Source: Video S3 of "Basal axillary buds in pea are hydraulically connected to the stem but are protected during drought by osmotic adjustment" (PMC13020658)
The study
The authors use optical dendrometers, small fixed cameras that image tissue in profile, to follow the size of the axillary bud at node 2 and the stem beside it in pea (Pisum sativum cv. Torsdag). Plants were either watered throughout or droughted from day 20 to day 50 after sowing. Changes in profile area are used as a proxy for growth and turgor.

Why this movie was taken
It is one replicate (label W4) of the well-watered group, watered to field capacity every 2 days. No fluorescent marker is used. The single view shows the stem, the node-2 bud and a fixed black paper strip, a reference for thermal expansion of camera parts. Stipules at node 2 were cut off on day 14 to expose the bud. Images were recorded every 5 min under a 12 h photoperiod; the movie may not include every image. The number at top left runs from 17 to 53, apparently plant age in days. No scale bar is given.

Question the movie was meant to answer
How do the dimensions of the bud and the adjacent stem behave, within each day and over weeks, in a plant that is kept watered?

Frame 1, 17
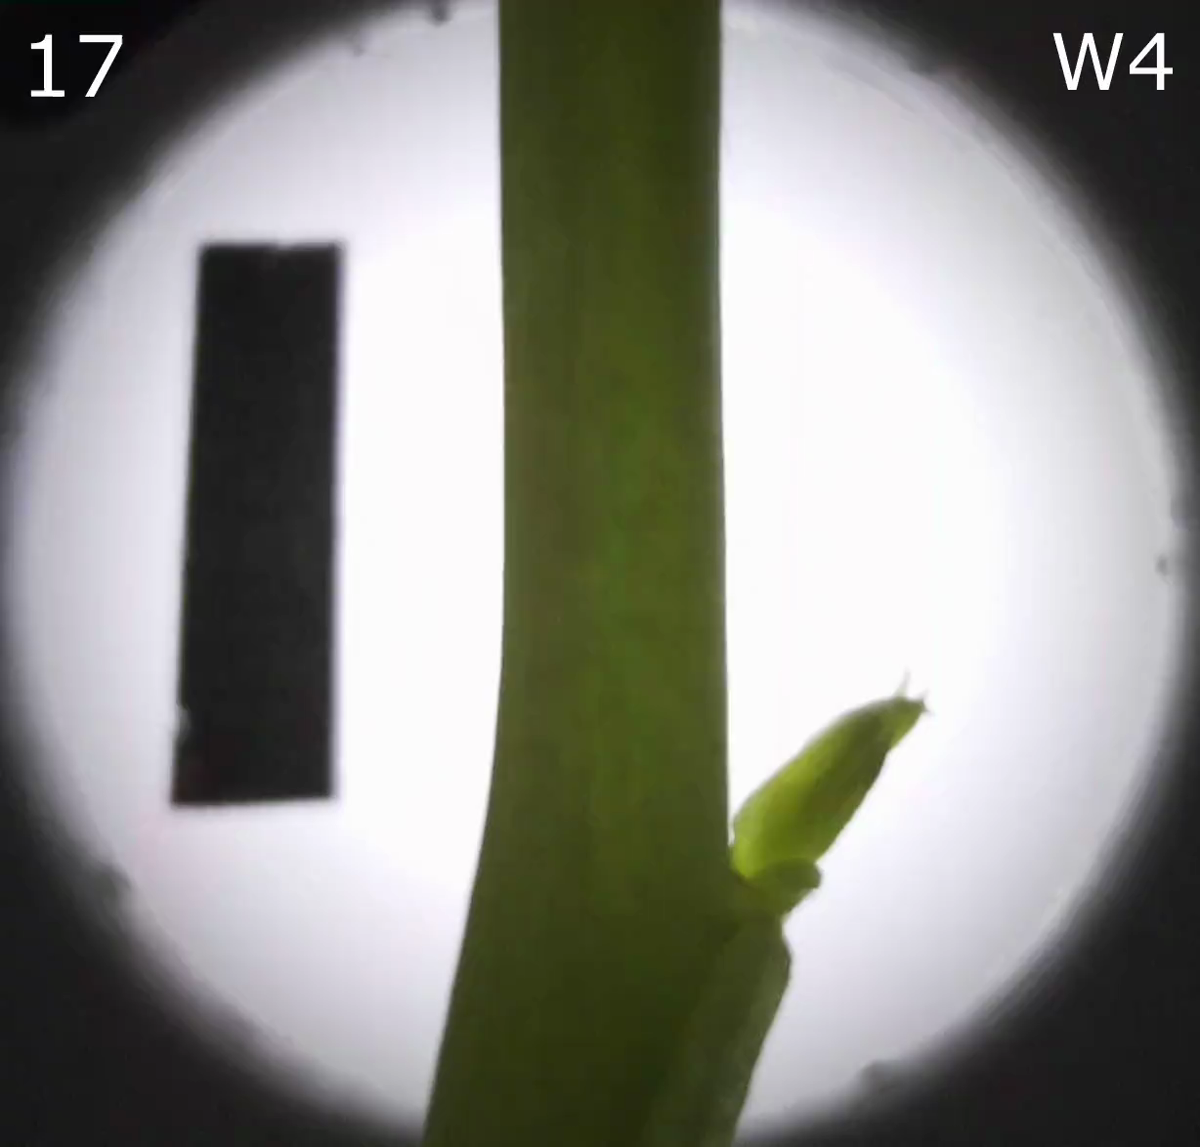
The system is a pea shoot at node 2, where an axillary bud sits in the angle between the main stem and the cut leaf base left when the stipules were removed on day 14. A small, pale, cup-like organ is wedged between the bud and that cut base; it may be an accessory bud in the same axil or a basal scale of the main one. The main bud is a miniature shoot: a meristem and young leaves enclosed by older ones. In pea generally, such basal buds are restrained by the growing shoot tip, through auxin moving down the stem, strigolactone, and competition for sugars, while cytokinin promotes their release [PMC10231355].

Both organs depend on water. Xylem supplies it, transpiration by the leaves above pulls it away, and the balance sets cell turgor. Stems therefore commonly shrink by day and refill at night, while lasting enlargement requires turgor to stretch yielding walls. How tightly the bud is coupled hydraulically to the stem is less obvious, and following both profiles under regular watering tests this without drought.

At day 17, the bud is already a distinct, closed organ, about as long as the stem is wide, with fine leaf tips emerging at its apex but no visible elongated internode. Its smooth, plump outline and the stem's straight, unwrinkled flanks fit well-hydrated tissue. One frame cannot show whether the bud is dormant or slowly growing.

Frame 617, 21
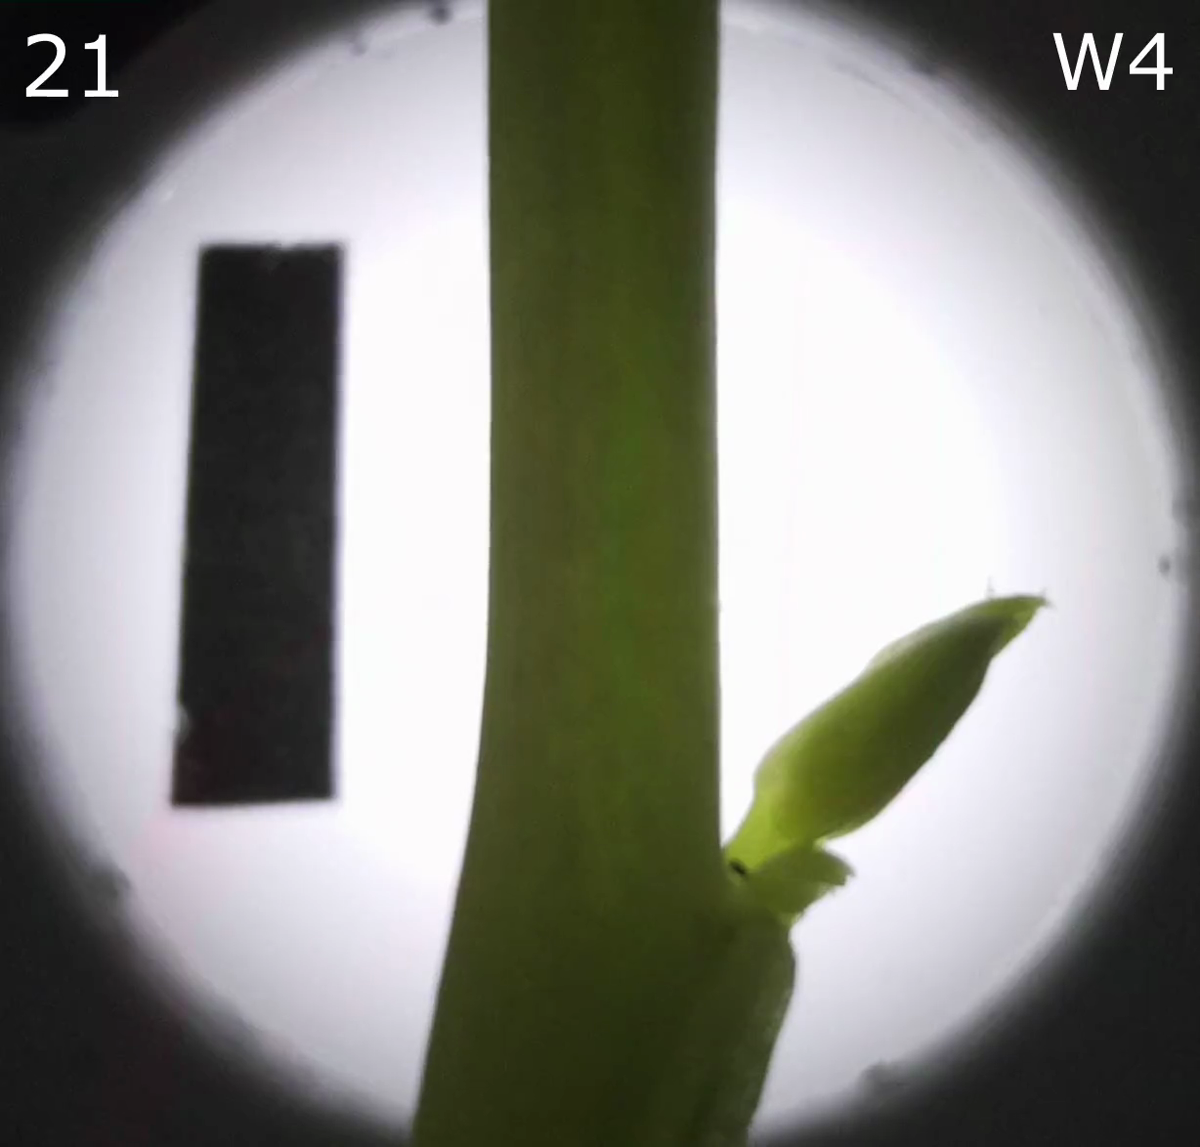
The bud was not fully dormant: it goes through a burst of growth lasting a little over a day and then nearly stops. It is unchanged until the afternoon of day 17, then lengthens abruptly, is about half again as long by midday on day 18, and is roughly two-thirds longer than at the start by day 19. After that its length barely changes through day 21. The bud also thickens, and a narrow stalk now separates its swollen part from the axil, so its basal tissue has probably elongated along with the enclosed leaves. A lasting gain this large fits irreversible wall yielding with water uptake better than simple refilling of existing cells.

The stem meanwhile breathes daily. It narrows by about 0.5% in the light and regains this, plus a small growth increment, in the dark, reaching about 4% more by day 21. Once the bud stops lengthening, its profile shows the same rhythm, about 2% smaller by midday on day 20 and restored by night. The reference strip widens slightly by day, so it cannot explain this shrinkage. In other plants such width changes track stem water potential [PMC9467656], so both organs probably lose water to transpiration and refill together.

Because the daily loss is small and fully recovered, water shortage is an unlikely reason for the pause. Renewed restraint through auxin, strigolactone or sugar competition is plausible, but is not visible here.

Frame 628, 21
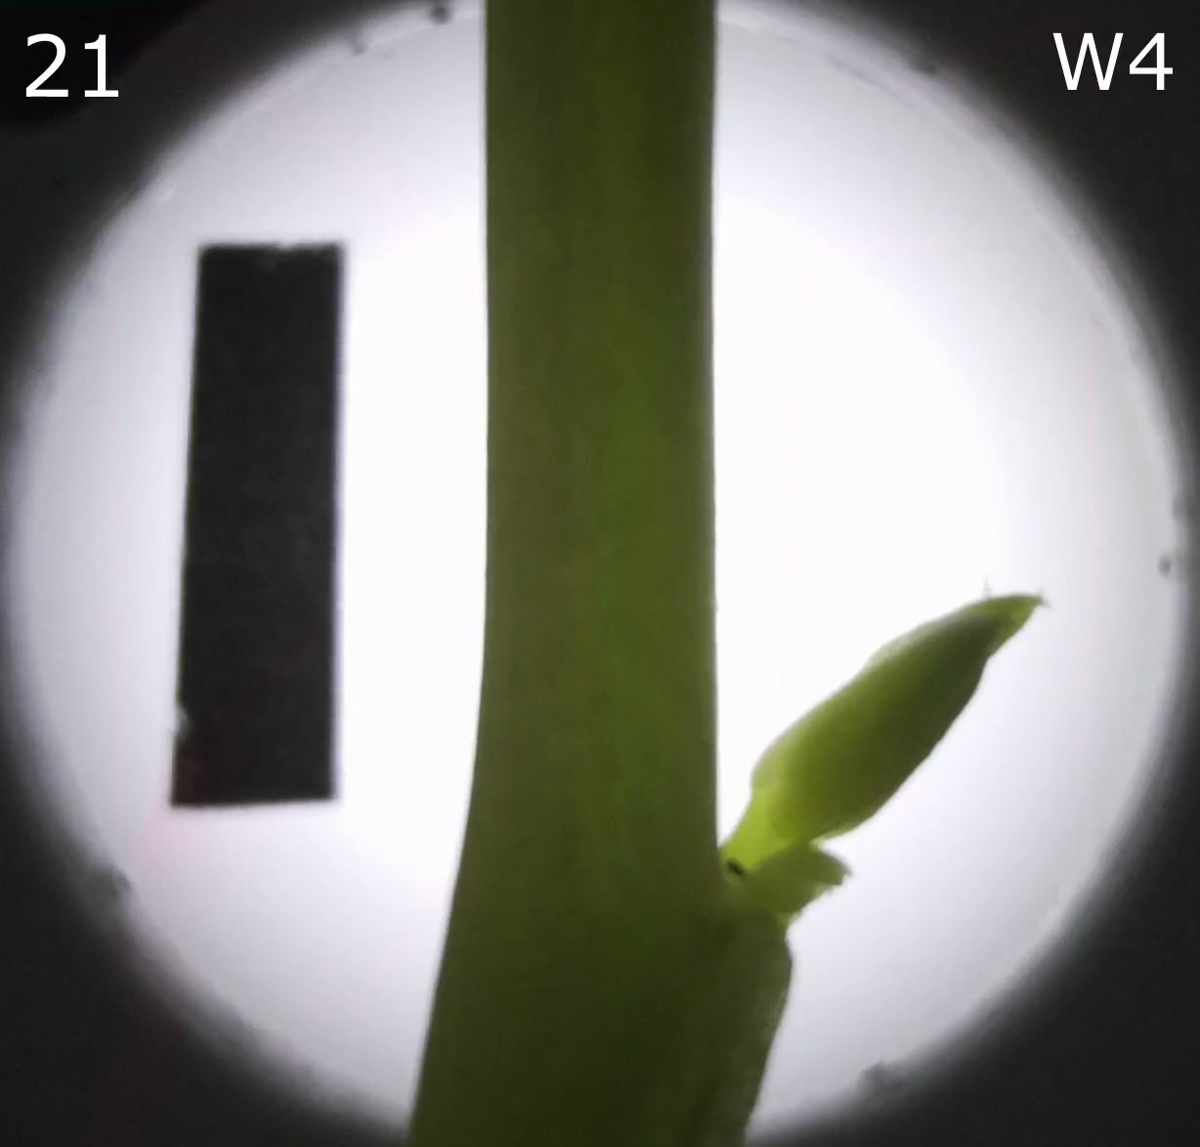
The node is near the low point of its daily water cycle, with the bud still in the near-pause that followed its growth burst. In the middle of day 21 the stem is already about 0.5% narrower than before dawn and changes by only a fraction of a percent here. The bud's profile is slightly smaller than in the early morning, its tip marginally drawn in, as on the day before. This fits transpiration removing water from both organs in the light. The stem, the bud and the small organ below it also shift together very slightly relative to the fixed strip, which fits a small sway or bend of the shoot and is not growth.

The bud's swollen body, pale stalk and leaf tips keep their proportions, and its plump outline and the stem's smooth flanks show only a mild, routine loss of turgor. The pause in lengthening is therefore probably limited by how readily the bud's walls yield or by signals restraining growth, rather than by a clear water deficit. So brief an interval cannot exclude very slow growth.

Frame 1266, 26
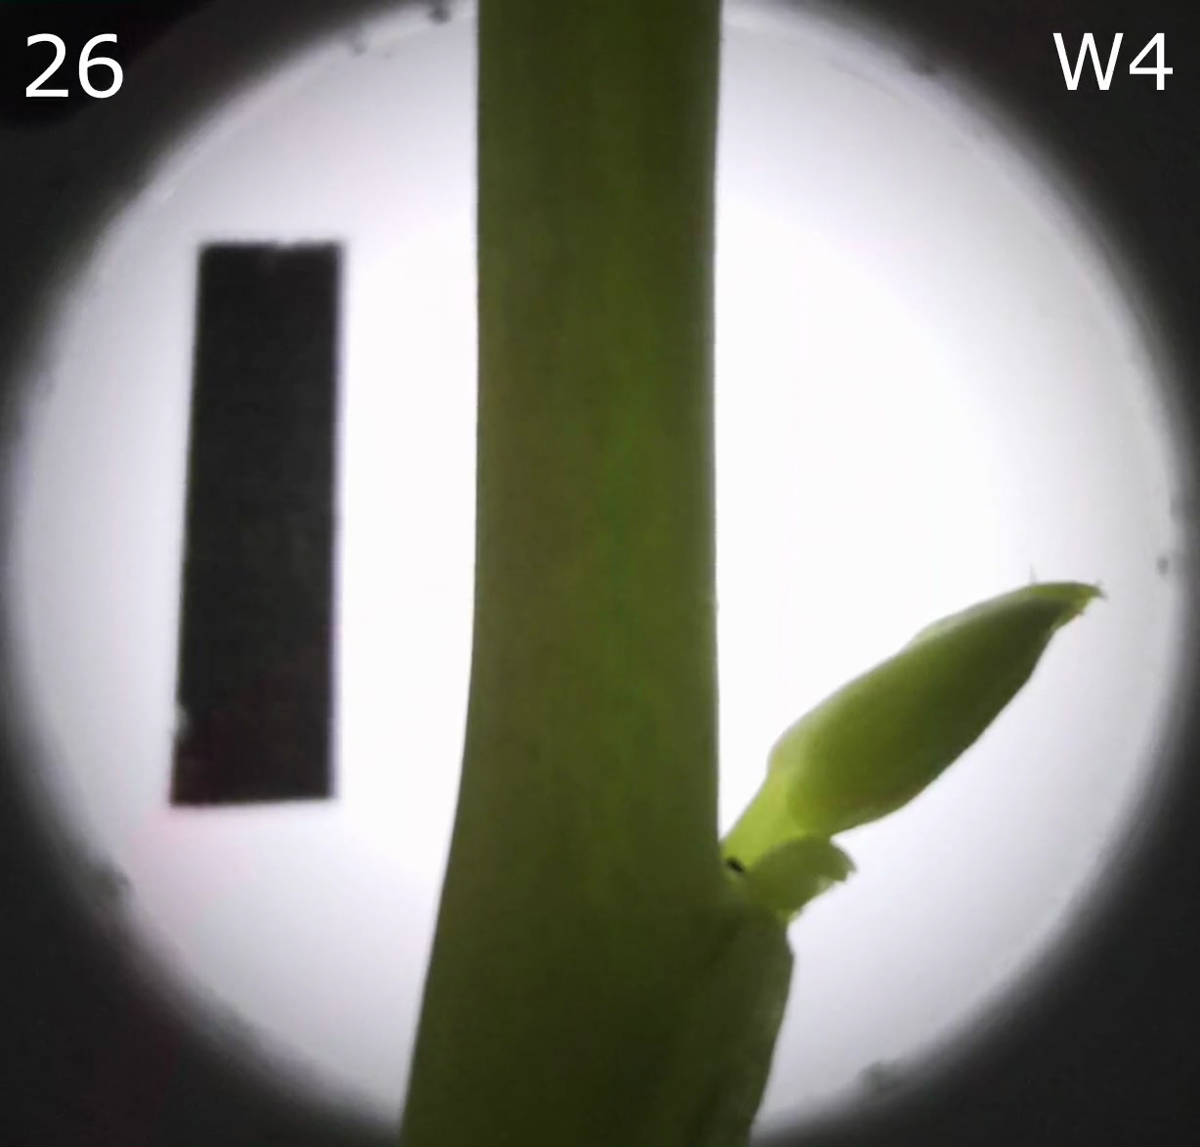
The bud holds its near-pause until midday on day 24, then resumes growth in a second, smaller burst. Its length changes by only about 1% from day 21 to that point, then rises by about 9% in roughly ten hours, from early afternoon to midnight. It slows again through day 26, ending roughly 12% longer. The swollen body also broadens by about 8% in the same burst and the pale stalk extends, so both the enclosed leaves and the bud's base are enlarging. The bud also leans a few degrees farther from the stem, perhaps because the stalk's stem-facing side elongates more.

During the pause, bud and stem keep shrinking together each day, by about 2% in bud profile and 0.5% in stem width, and refilling by night. The burst starts while the stem is at its narrowest, so it is not simply the bud swelling with the stem's recovery. Both gains persist, the stem reaching about 5% more, mostly at night, which fits wall yielding under sufficient turgor. A passing easing of hormonal or sugar restraint could explain the burst, as could a recent watering; these frames cannot separate them. The closed leaves show no outgrowth into a branch.

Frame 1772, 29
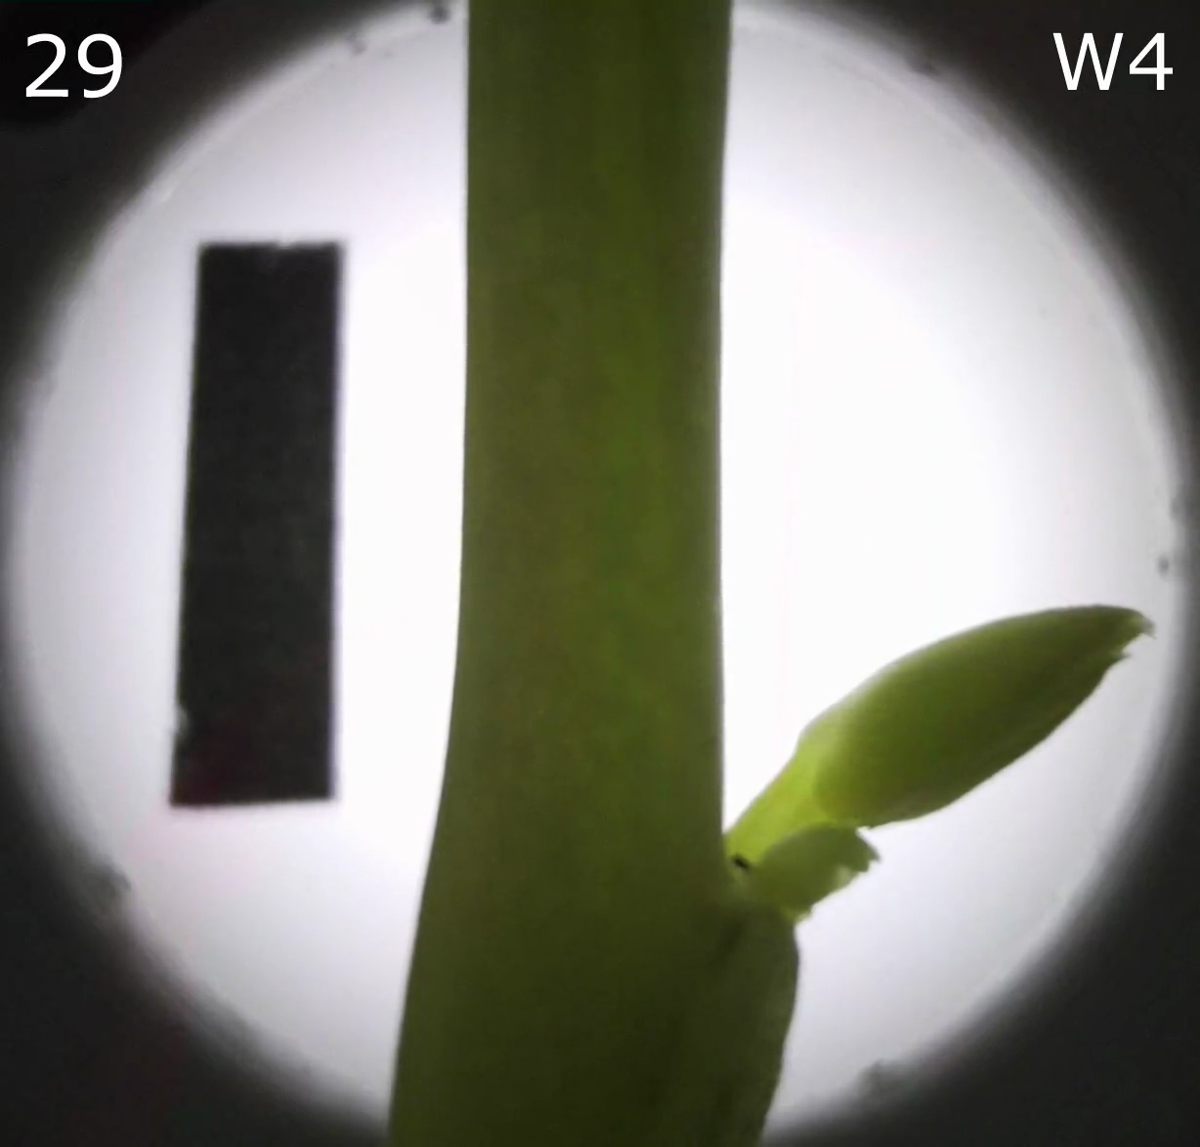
The bud returns to slow growth, then speeds up again on day 29, and now it thickens more than it lengthens. Its length is almost static into day 27 and then rises gradually to about 4–6% more by late day 29, with the pale stalk roughly a third longer. The swollen body keeps about the same length but broadens by roughly a tenth up to early day 29 and by more than a tenth again in the last half-day. The enclosed leaves are therefore expanding in girth, not only the basal tissue. This is still not branch outgrowth.

The stem grows faster too, thickening by about 8% beside a nearly unchanged reference strip. Most of each day's gain comes in the evening and night, while by day growth nearly stops or slightly reverses, as expected if transpiration lowers turgor in the light.

In the last half-day the bud also leans outward by several degrees and its leaf tips look more separated. The organ below moves too, so the node may have twisted slightly and exposed a broader face of the bud; some of the late broadening could be that turn. The sharp rise in stem growth the same night makes real swelling likely as well. The earlier lean therefore need not reflect differential growth alone.

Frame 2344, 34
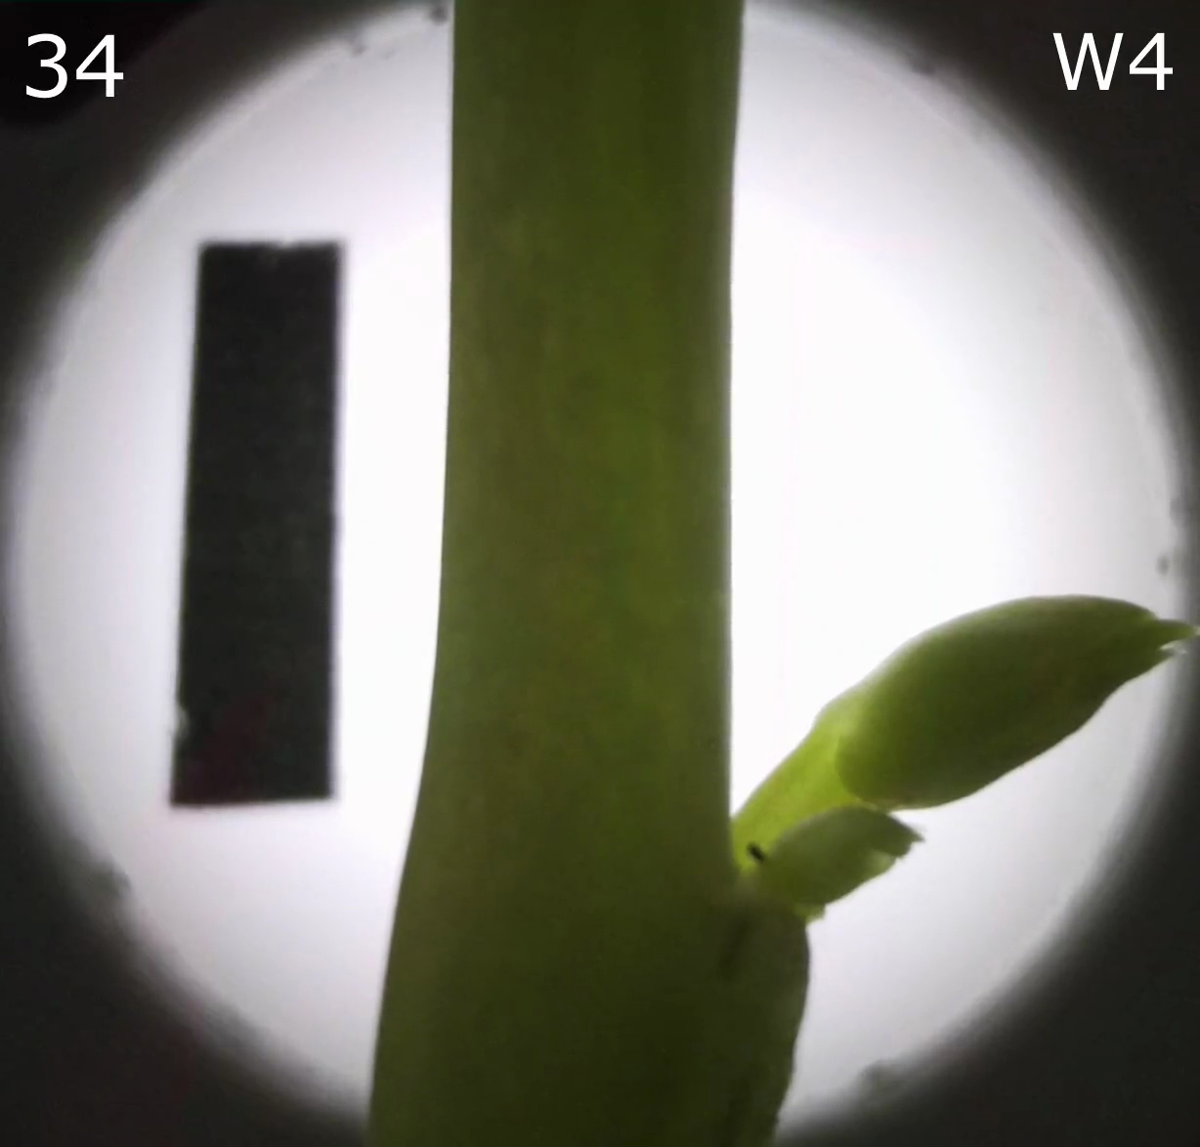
The bud keeps growing, but in spurts, now thickening as well as lengthening, while the stem adds girth faster than before. Growth continues through day 30, pauses on day 31, gains several percent in length within about six hours around midday on day 32, and is nearly halted by day 33–34. Over the whole interval the bud lengthens by at least 5%, a minimum because its tip reaches the edge of the view. Its swollen body broadens by about a tenth, although slight turning of the node may add to that profile. The stalk still extends, and the enclosed leaves are probably expanding too.

The stem widens by about 10%, between 2 and 3% each day, most of it in the evening and night. These sustained gains fit turgor-driven wall expansion that is held back by daytime transpiration. Stem thickening may also involve new cells from the cambium, which this view cannot resolve.

The organ beneath the bud grows by about a fifth, so it is living tissue and more likely an accessory bud than a passive scale. The main bud remains closed, without branch outgrowth. On the morning of day 32 a few beads appear briefly on the stem flank and vanish within hours; they are probably surface water.

